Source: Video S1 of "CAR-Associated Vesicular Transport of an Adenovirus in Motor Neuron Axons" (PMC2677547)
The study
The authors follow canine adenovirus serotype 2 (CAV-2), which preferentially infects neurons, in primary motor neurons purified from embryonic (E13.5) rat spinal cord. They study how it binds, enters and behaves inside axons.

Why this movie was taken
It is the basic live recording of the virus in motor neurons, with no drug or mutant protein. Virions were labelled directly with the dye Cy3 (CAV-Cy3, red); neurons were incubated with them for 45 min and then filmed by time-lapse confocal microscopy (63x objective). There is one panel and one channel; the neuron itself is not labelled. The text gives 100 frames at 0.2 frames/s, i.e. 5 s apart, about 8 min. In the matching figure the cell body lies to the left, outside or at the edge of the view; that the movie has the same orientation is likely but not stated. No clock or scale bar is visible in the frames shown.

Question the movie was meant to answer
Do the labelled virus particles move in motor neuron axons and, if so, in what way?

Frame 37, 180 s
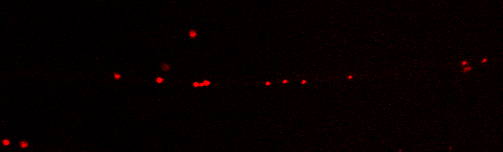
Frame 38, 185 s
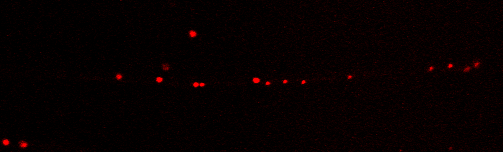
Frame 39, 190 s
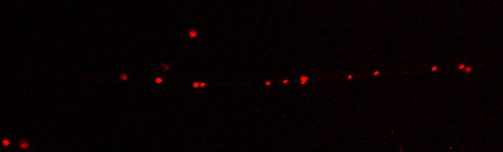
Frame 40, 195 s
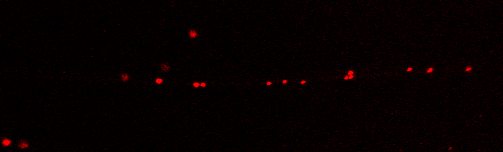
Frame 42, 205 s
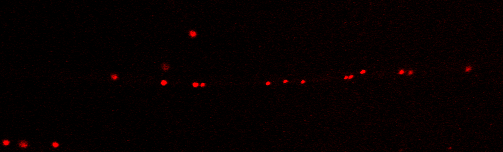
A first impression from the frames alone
Held virion shifts sideways as the bright cargo passes, then settles at a new site. Seen: at 165 s this virion lies on the held line. By 180 s it has moved across the axon toward the runners' side by about 0.5% of the field width. It stays there at 185-195 s. By 205 s it is back on the line but about 1% farther outward, near where it remains to the end. The nearby dim particle, the off-axon particle and the trio pair do not share the shift, so stage drift is excluded. The bright cargo passes it outward between about 170 and 180 s. Smaller runners passing at about 225-240 and 475-480 s cause no similar shift. The notes say held virions are passed without being displaced; this is probably an exception. Inference: a bulky cargo may deform the axon membrane or cytoskeleton, or briefly snag the virion or its tether, and release it to a new anchoring site. The final displacement matches the cargo's direction, but it comes about 20 s later, so chance remains possible.

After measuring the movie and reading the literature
Held virus steps sideways as large cargo passes
One parked virus particle moved about a third of a micrometre towards the middle of an axon for about 25 seconds as the brightest moving particle went by, but it had begun to move before that particle arrived, and six other parked particles on the same route did not stay displaced.

Labelled adenoviruses in this axon are either carried rapidly along it or held for minutes near one edge. The first reader saw one held virion step sideways as the brightest outward cargo passed. The step is real, but its cause is not shown, and the order of events speaks against a simple push: the virion was already 1 px (5 SD) off its line at 175 s, while the cargo was still 3 µm away.

Tracking shows a move of 3.3 px (about 0.37 µm) across the axon, peaking at 185 s and over by 205 s, against a scatter of 0.19 px. The off-axon reference stays still, and the virion's brightness and size do not change, so drift and exchange with the cargo are excluded. No other tracked held virion makes such a move; every other flag is a passer merging with it or capturing the tracker.

The averaged movie outlines the axon as a ribbon with two bright edges about 0.7 µm apart. The virion sits on one edge, and during the event near the middle. The edge beside it shows no consistent shift. Two of three positions lie at the limit of their normal range, in opposite directions, and a 3 px shift would have been seen. A large bulge is therefore not supported; a small local one remains possible.

Counts cut both ways. The virion was passed 11 times. It shifted at the single pass by a large cargo, the biggest mobile spot in the movie, and at none of 10 passes by smaller ones. That cargo also ran nearer the held edge than most. Yet the same cargo passed six other held virions and left none displaced sideways. The shift lasted 20 s after the cargo had gone.

The claimed new site does not hold. The outward step at 205 s has no passer beside it, an equal step occurs at 105 s also with none, and the virion later wanders back to its starting position. The second movie gives no matching event, but it is a weak test.

The paper plots this virion's axial wander in Fig 2B, but a kymograph cannot show sideways motion, and the passages read do not discuss it. The nearest paper opened, a review, covers stationary cargo impeding moving cargo; I found no report of the reverse in a limited search.

Verdict: one genuine release of one virion from the axon edge. A coincidence is slightly more likely than a cargo trigger (inference). More large-cargo passes and a labelled membrane or cytoskeleton would be needed.

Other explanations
1. Spontaneous motion of a weakly held virion or its endosome (50%). For: P wanders 156-167 px with axial steps up to 3.9 px and no passer; movement starts before arrival. Against: it is the only lateral excursion of its size and coincides with the only large cargo. Post hoc chance of onset within one frame of that pass is about 3% (inference), not corrected for the choice of event.
2. Microtubule or tether moved ahead of the cargo (about 5%, inside the cargo-linked 40%). It would explain the precursor; untestable here.
3. Bulge of the membrane or whole axon (under 5%). Against: edge data of a check and the 25 s duration. A bulge within about 6 px of P is not excluded.
4. Particle exchange, drift or tracking artefact (under 2%): against, checks.

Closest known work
Nearest opened: PMC6823667 (crowding review; passages). Same: encounters of moving and stationary cargo in axons. Differs: it reports stationary cargo impeding moving cargo. It cites Che et al. 2016, PMC4695265, on cargos slowing when crossing stationary organelles; I tried to open this but it is not in the collection.
PMC2677547 (source; keyword reading and figures): same virion, axial wander plotted; lateral excursion and cargo link not found.
PMC2777510 (opened, passages): adenovirus 2 shows diffusion, drift and confinement at the cell surface; not in axons, no passing cargo.
PMC7563147 (opened, passages): cites Wang et al. 2020 on radial contractility and axonal trafficking; no displaced held particles in the passages read.
PMC6245579 (not opened, search text only): drag near axon walls.
Left as new: one lateral excursion of a held virion coincident with a large passer, cause unproven.

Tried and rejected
Drift. Exchange. A 3 px shift of the axon edge (with a rolled-image control; an earlier script failed part way). Other lateral excursions (merges). Effect of smaller passers (0 of 10). Effect of the cargo on other held virions (0 of 6; H4 moved axially by 2-3 px later, when a second particle parked beside it and left). Lasting new site (not stable). Repeat in S2 (a178 gave lateral flags but the crops show a second bright spot beside it; b190 was lost; f369 merged onto a neighbour). Searches 19-21, 23-25, 33, 34, 36 gave no report of a held axonal particle displaced by a passing one, within the open collection and title/abstract matching.

